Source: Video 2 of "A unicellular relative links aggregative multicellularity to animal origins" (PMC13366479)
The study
The authors culture Ministeria vibrans, a marine, free-living, bacteria-eating filasterean protist, and ask whether its cells can form multicellular groups and, if so, by what route.

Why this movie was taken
It is a test of the role of cell replication. M. vibrans strain Tong (ATCC 50519), grown with a single bacterial species, Thalassospira lucentensis Mv1, was treated with aphidicolin, an inhibitor of replication (20 µg/ml), in fresh 5% seawater complete medium. Cells were placed at 5 × 10^5 per ml (200 µl) in an ultra-low-attachment 96-well plate and filmed on a Cytation C10 imager. One panel, greyscale transmitted-light view (apparently bright-field), with no fluorescent marker. The printed clock runs from 0 to 36 h; 37 frames suggest about one per hour, although the methods give 2 h intervals for 3 days, so the exact interval is unsure. Scale bar 1000 µm. Untreated control cultures are not shown in this movie.

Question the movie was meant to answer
When replication is blocked, does the arrangement of the cells in the well change over time, and if so how and when?

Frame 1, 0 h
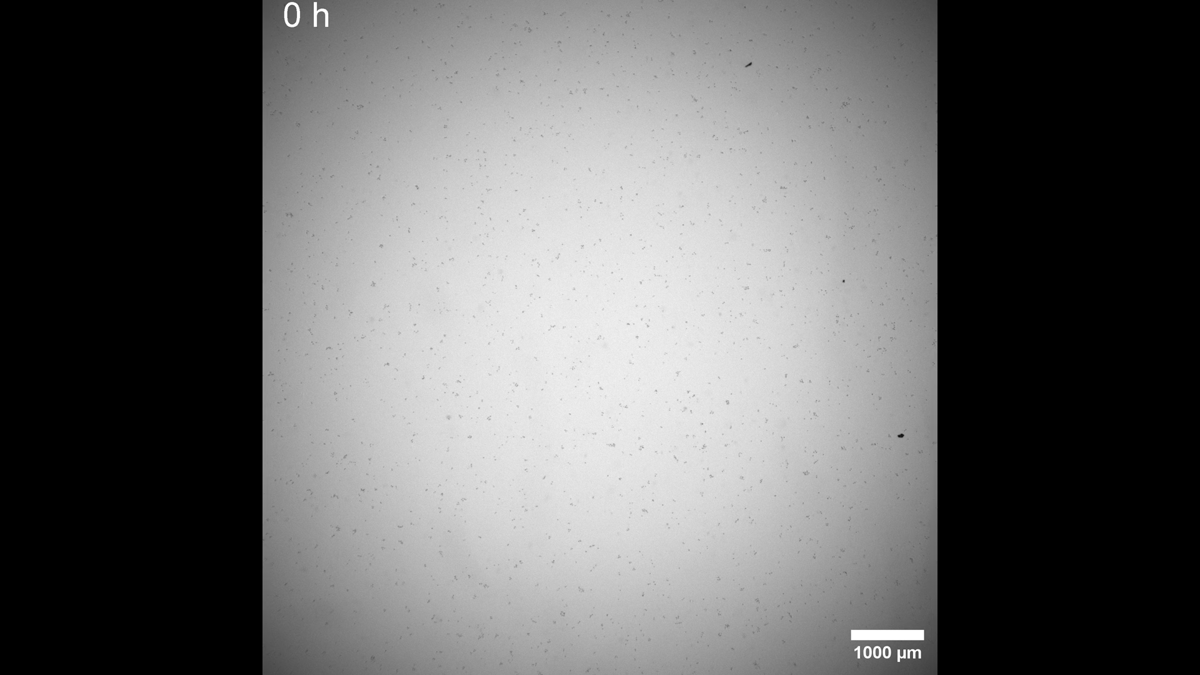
*Ministeria vibrans* is a filasterean, a close unicellular relative of animals. Its cells are spheres only a few micrometres across, with slender radiating microvilli and a flagellum, and they feed by engulfing bacteria, here *Thalassospira*. Cells can form a group in two ways: daughters can stay joined after division (clonal), or separate cells can meet and adhere (aggregative). Aphidicolin separates these routes because it inhibits the replicative DNA polymerases of eukaryotes, stopping cells in S phase while leaving motility and adhesion machinery largely available. In the related filasterean *Capsaspora*, cells still aggregated with division blocked this way (PMC3870316). Bacterial replication uses a different polymerase and is probably spared, so food or bacterial cues may persist. The ultra-low-attachment surface discourages cells from anchoring to plastic, which favours cell–cell contact. Any large groups that form would therefore have to come mainly from existing cells, provided the block works, which this movie alone cannot verify.

At 0 h the population is dispersed: hundreds of small, faint specks cover under 1% of the imaged floor, with no large masses. By the printed bar the field would be about 9.5 mm wide, wider than a 96-well floor, and the smallest specks about 28 µm, though these cells measure only about 2–4 µm in the paper's close-up movie. The bar is therefore probably several- to tenfold too long, and the specks are probably single cells, doublets and short chains, possibly with some bacteria. Most cells are presumably still suspended above the floor. The few very dark bodies look like debris.

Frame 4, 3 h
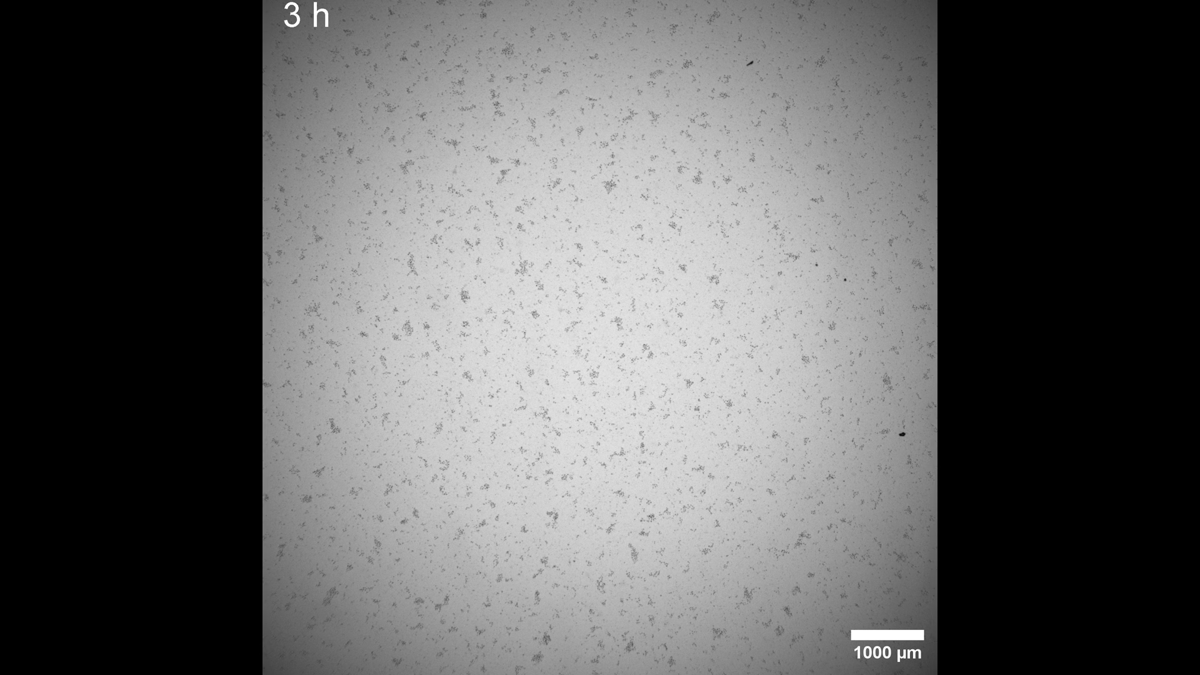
The cells are settling onto the floor and already lie in many small, local clumps, with no sign yet of gathering toward a common centre. From 0 to 3 h the separate specks rise about eightfold and covered floor goes from under 1% to about 6%. By 2 to 3 h loose, irregular clusters, the biggest seven to ten speck widths across (about 200–280 µm by the doubtful printed bar), are scattered among many small specks.

Arrival therefore dominates this interval: cells are probably still sinking out of several millimetres of medium, which takes micrometre-sized cells hours, and landing beside or on others. Some clumps may form while still sinking. At this seeding, settled cells would lie only tens of micrometres apart, so short movements or drift could bring them into contact, perhaps through their microvilli.

The ragged, open outlines show groups in which single grains, probably cells, stay distinct. Few groups can be followed from one hour to the next, so they do not yet seem fixed to the floor. Such an increase within three hours is hard to explain by division, even if aphidicolin acted incompletely. Bacteria may contribute to the clumps.

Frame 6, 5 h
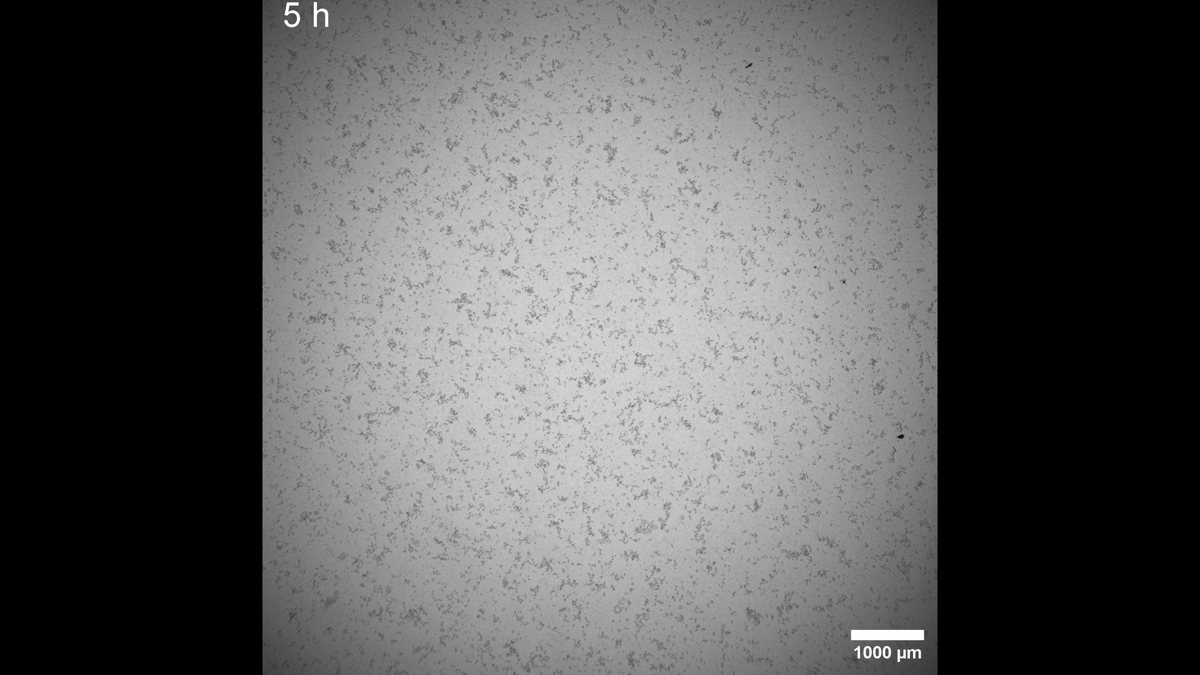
The population is still filling the well floor, and its groups grow larger but stay loose and changeable instead of maturing into compact aggregates. From 3 to 5 h covered floor roughly doubles, from about 6% to 13%, and the number of separate specks and chains nearly doubles too, filling gaps between the earlier clumps. Extended patches go from rare to common, yet they are open strings of distinct grains, no denser than before.

The individual clumps cannot be matched reliably from hour to hour, although the dark debris stays almost in place. The groups are therefore probably mobile or exchanging members, with contacts weak enough to break and re-form. Newly arriving cells also disguise older groups.

Continued settling is the likeliest source of the extra material. Sharper focus on the floor layer, growing bacteria or some division escaping aphidicolin could also contribute. The cells show no convergence toward a centre yet; denser coverage should simply make encounters more frequent.

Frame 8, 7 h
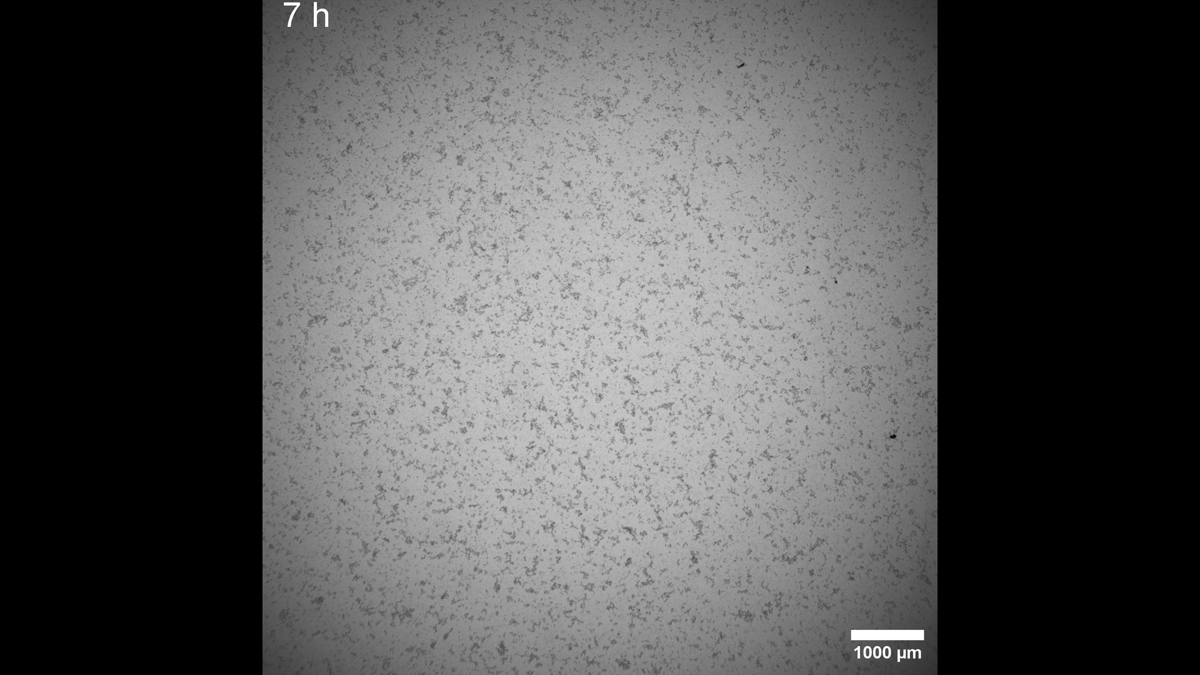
The cells are beginning to hold their places on the floor while more of them arrive, so the loose patches spread and persist rather than shrink into tight clumps. From 5 to 7 h covered floor rises from about 13% to 18%, separate specks increase by about a fifth and extended patches double in number. The patches remain open and elongated.

After almost no hour-to-hour correspondence earlier, part of the pattern now survives each hour, and some larger patches can be recognised. Stronger cell–cell contacts, attachment to the floor, or a growing bacterial film that traps cells could each slow their movement; the movie does not separate these. The grains in some patches look less distinct by 7 h, as if drawn closer, but patches barely darken and a slight focus change could do the same.

Debris and neighbouring clumps jump sideways together by about four speck widths at some hours and then return, as expected from repositioning of the plate and not from cell migration. There is still no convergence toward a centre.

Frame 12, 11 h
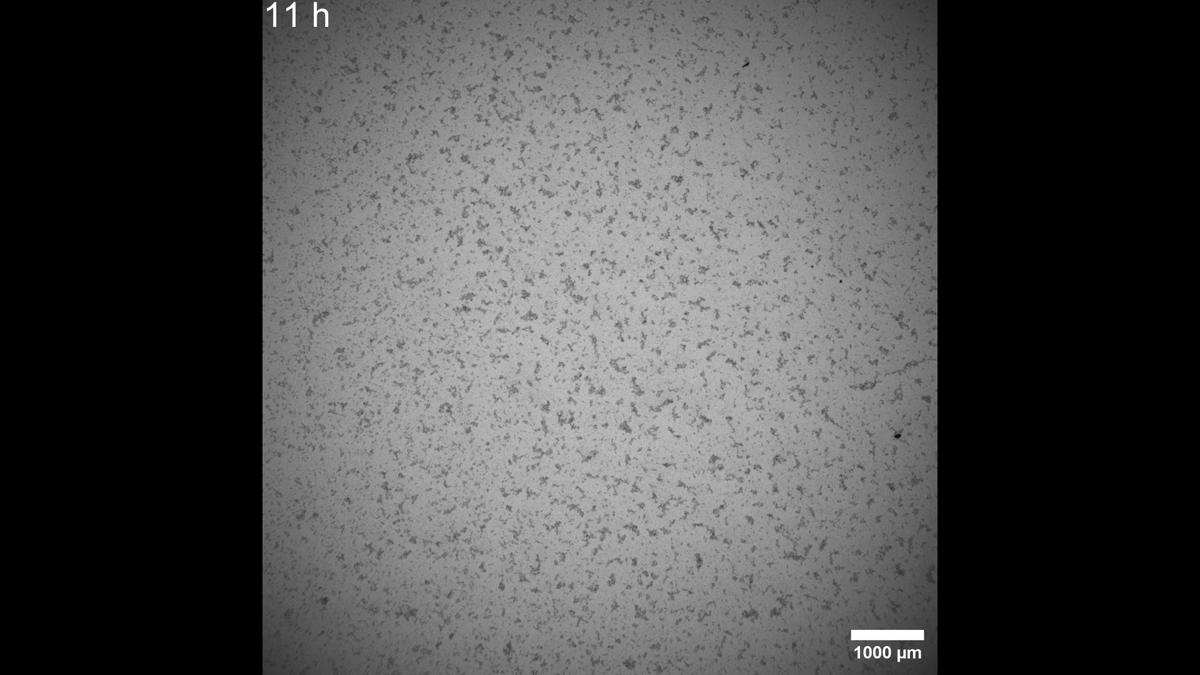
The population becomes fixed in place: clumps that were reshuffling at 7 h keep nearly the same shape and position from hour to hour by 10–11 h. Meanwhile they thicken and spread locally. Covered floor still rises, from about 18% to 21%, mostly before 9 h, extended patches nearly double in number, and the covered areas darken. Small specks decline only slightly and the total of separate objects hardly changes, so neighbours join in places while new cells still arrive.

The simplest reading is that contacts now hold, either between cells, to the floor, or to a bacterial film spreading under them. Growth that needs only arriving cells and adhesion fits a replication block, though the movie cannot exclude some division or bacterial growth. The irregular, branched outlines suggest the clumps join without rounding up. Single grains blur together, which could mean closer packing or a focus change.

Near one side of the well, material lines up between 10 and 11 h into a strand about 40 speck widths long (some 1.2 mm by the printed bar), nearly broken at its middle. It may be linked clumps under tension, cells caught on a fibre, or material gathered by flow. There is still no convergence toward a centre.

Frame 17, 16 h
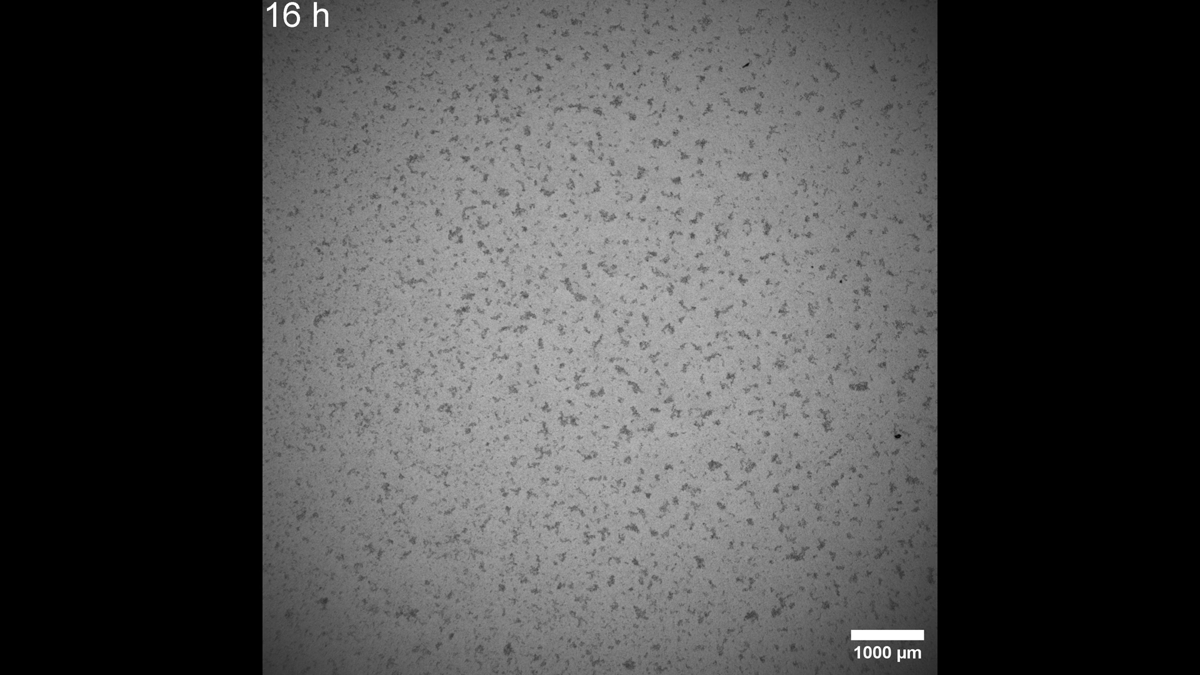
The clumps sit still and slowly draw in where they are, with little merging and no larger-scale gathering. From 11 to 16 h most keep their positions and shapes from hour to hour, separate objects fall by only about 6%, and small specks by about a tenth. Some loose arms shorten, and the gaps between clumps become slightly cleaner.

The strand near one side is the clearest case: by 12 h a clear gap separates two stretched pieces, by 13 h both have shortened, and by 16 h the inner one is a compact clump and the outer one a smaller irregular one. A nearby diagonal string shortens similarly. This weakens the fibre idea in my 11 h note and suggests linked cells under tension, perhaps pulling through microvilli or through cell bodies crawling over one another, though drift could have helped break the strand.

The covered area peaks at about 22% near 13 h and is 21% at 16 h, so arrival of cells has ended and nothing suggests net growth, as expected if replication is blocked. Small specks remain more numerous on the side opposite the strand. With clumps held in place, they can rarely meet, which probably explains why coarsening nearly stops. There is still no convergence toward a centre.

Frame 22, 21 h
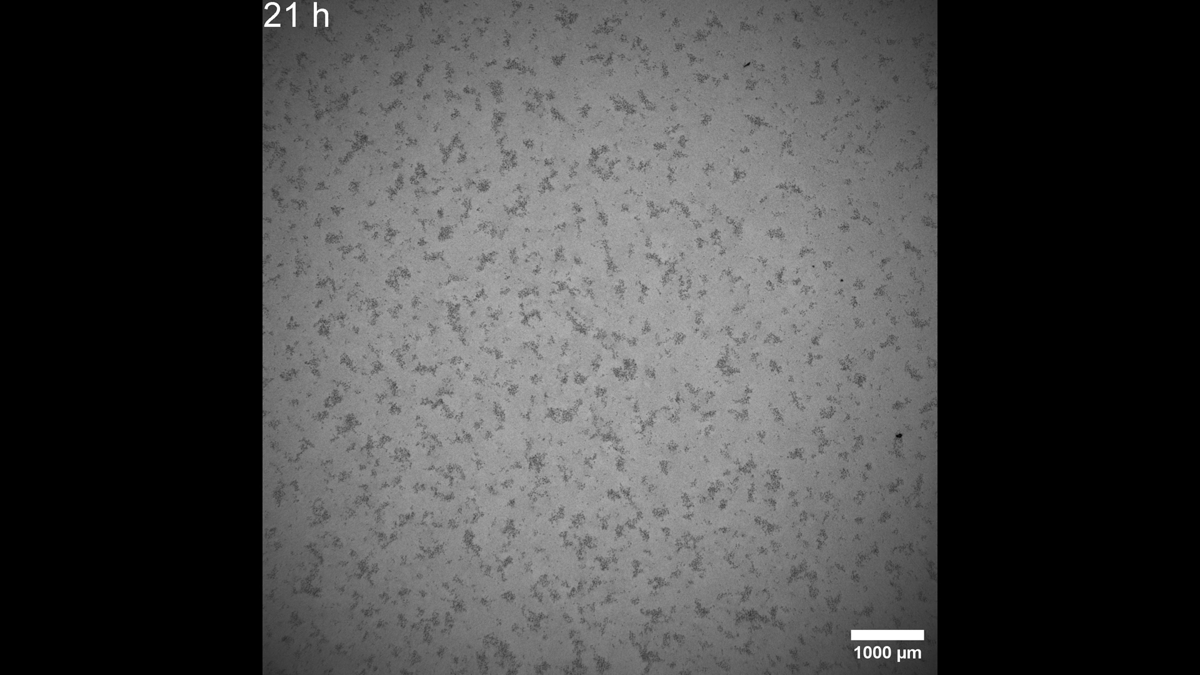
The population abruptly comes loose and merges. From 16 to 19 h the clumps keep their places, but between 19 and 20 h the whole pattern is lost: few clumps can be matched to earlier ones, separate objects drop by about 40%, and larger, looser, grainier groups appear everywhere. By 21 h the biggest span roughly 20 to 35 speck widths (up to about 1 mm by the printed bar), fine specks have thinned, and wider clear gaps separate the clumps. The side opposite the old strand has coarsened too.

The likeliest cause is shared release of clumps from the floor or from a bacterial film, which lets neighbours that had been held apart meet and adhere. Division could hardly produce such a well-wide change in an hour. An untreated culture of the same strain, in another movie of the paper, makes the same switch at 20–21 h, and there the change reaches one part of the field before the rest. Aphidicolin is therefore not needed for it, and a single jolt to the plate fits less well than a spreading release, though fluid motion may help. The debris stays nearly in place.

The grainy texture, with single grains visible again, suggests loosening or joining without smooth fusion; a focus shift may add to it, but cannot clear the gaps. There is still no common centre.

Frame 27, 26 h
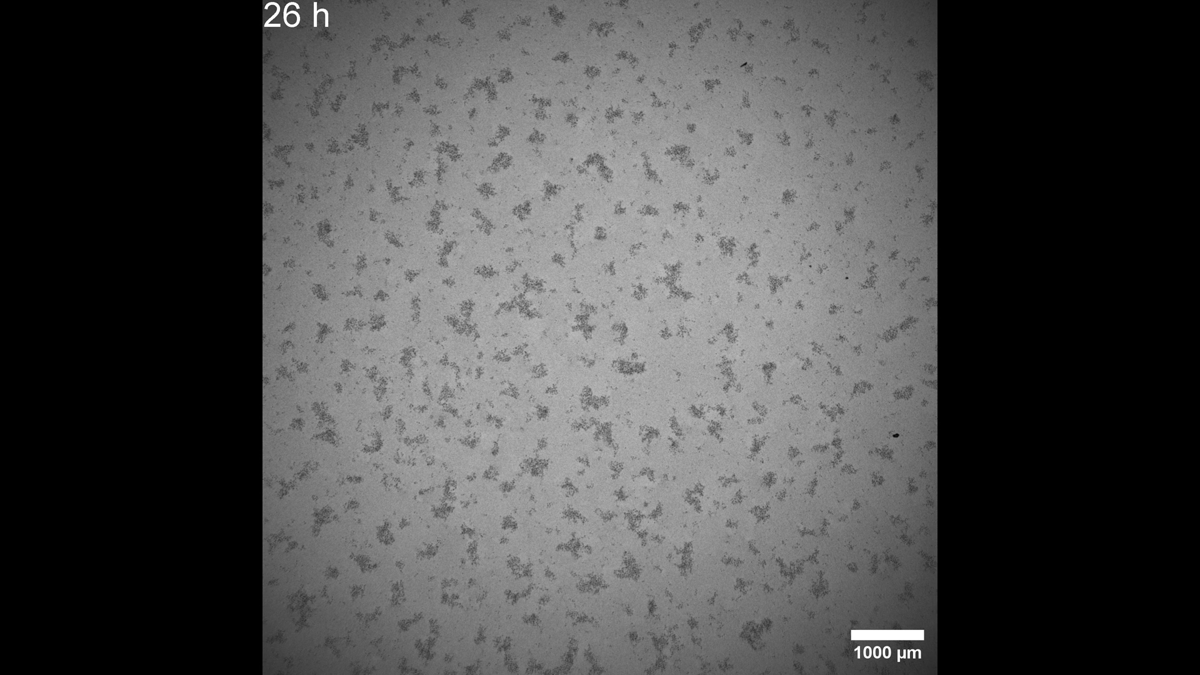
The population keeps coarsening, as whole clumps meet and join into fewer, larger aggregates that also pack more tightly. From 21 to 26 h separate objects fall by about a quarter, the typical large clump gains about a fifth in area, and the gaps between clumps widen. The biggest groups are about 20–30 speck widths long (some 550–800 µm by the printed bar). Near the middle of the well, several neighbouring clumps have become two such groups by 26 h. Many smaller clumps shift or disappear as separate units, and hour-to-hour matching improves again as the pattern steadies.

Because the trend runs over hours, the 20–21 h change was probably not just a focus shift. Total covered area falls by about 12% while the clumps darken and their outlines become less ragged, so larger size here reflects pooling and packing of existing cells, not new ones. Clumps probably drift or crawl into contact, but the movie cannot separate fluid motion from cell-driven movement.

The aggregates stay grainy and irregular, yet their gradual tightening suggests that cells rearrange within hours of joining. Merging remains local, with no common centre.

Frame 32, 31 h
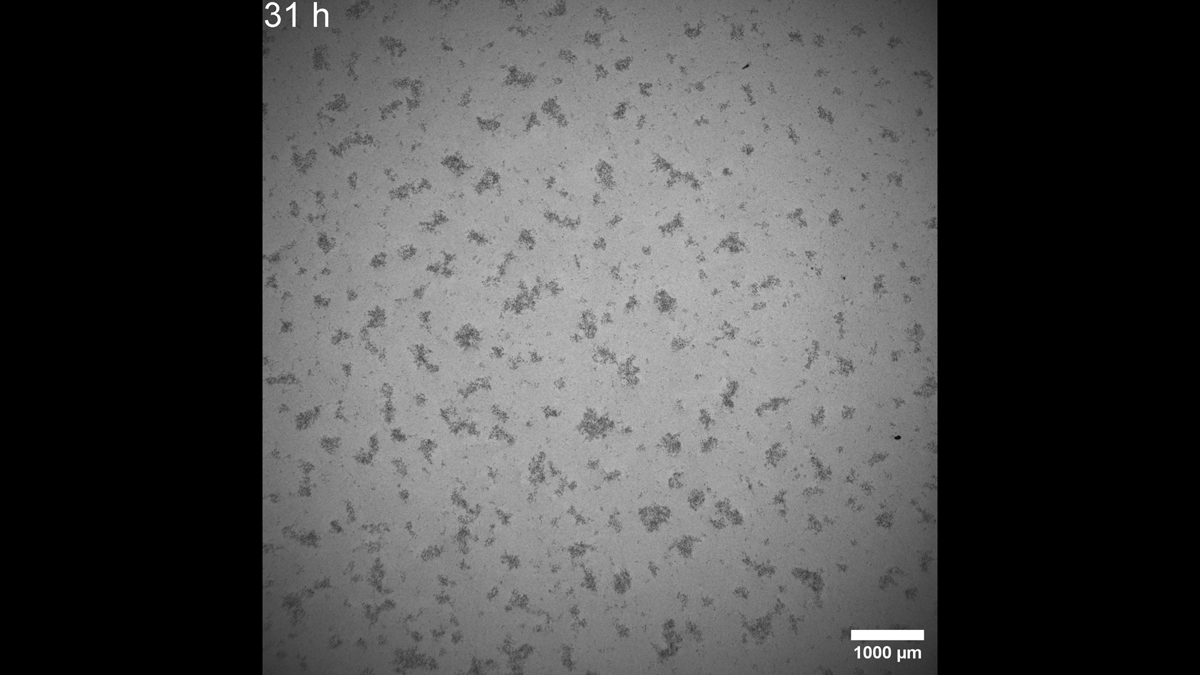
The population goes on pooling into fewer aggregates, and some of these visibly tighten. Large separate clumps fall in number by about a fifth from 26 to 31 h. Near the middle of the well, an open, branched group seen at 26 h gathers into a rounded mass some 13 speck widths across (about 350–400 µm by the printed bar). Just below it, neighbouring lobes join around 28–29 h and form a denser aggregate of roughly 500 µm by 30 h.

Aggregates therefore reshape within hours, probably as cells increase their mutual contacts by pulling or crawling. Compaction is not uniform. Another central clump loosens again by 30–31 h, and a long two-lobed group nearly separates, so some joins remain weak.

The largest groups gain only about 15% in area and total covered area falls by about a tenth, so redistribution and packing of existing cells still fit best, although some division cannot be excluded. Fine specks remain between clumps, and merging stays local, without a common centre.

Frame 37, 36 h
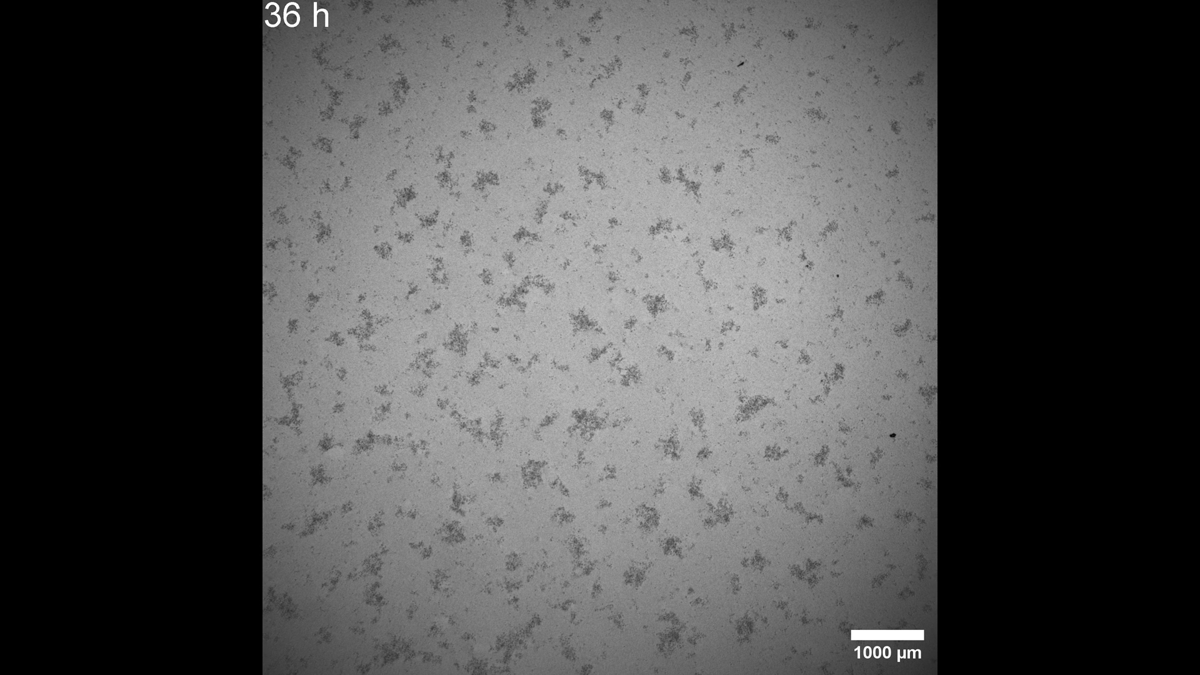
The pooling of cells has nearly stalled: merging and tightening in some aggregates are offset by loosening in others. Right of the middle of the well, two neighbouring clumps join between 32 and 33 h into one aggregate about 450–500 µm across by the printed bar, which persists. Lower down, an open, branched group draws into a compact mass by 36 h. Meanwhile the dense central aggregate becomes more open-edged by 35–36 h, and another large mass below it shrinks and loosens. Averaged over the field, the largest clumps stop growing, small specks increase slightly, and clump darkness and covered area fall by roughly a tenth. Compaction is therefore partly reversible, probably because adhesion stays weak enough for cells or small clumps to detach; cell shrinkage, death or focus could also lower the signal.

Over 36 h, dispersed cells became well-separated multicellular clumps, without a common centre. If aphidicolin worked, this supports aggregation of existing cells over clonal growth. In an untreated culture shown in another movie of the paper, clumps by 36 h are rounder and denser and cover about 1.8 times as much floor. Division therefore probably enlarges aggregates normally, though aphidicolin could also impair cells in other ways, cells are not counted, and bacteria may add to both.

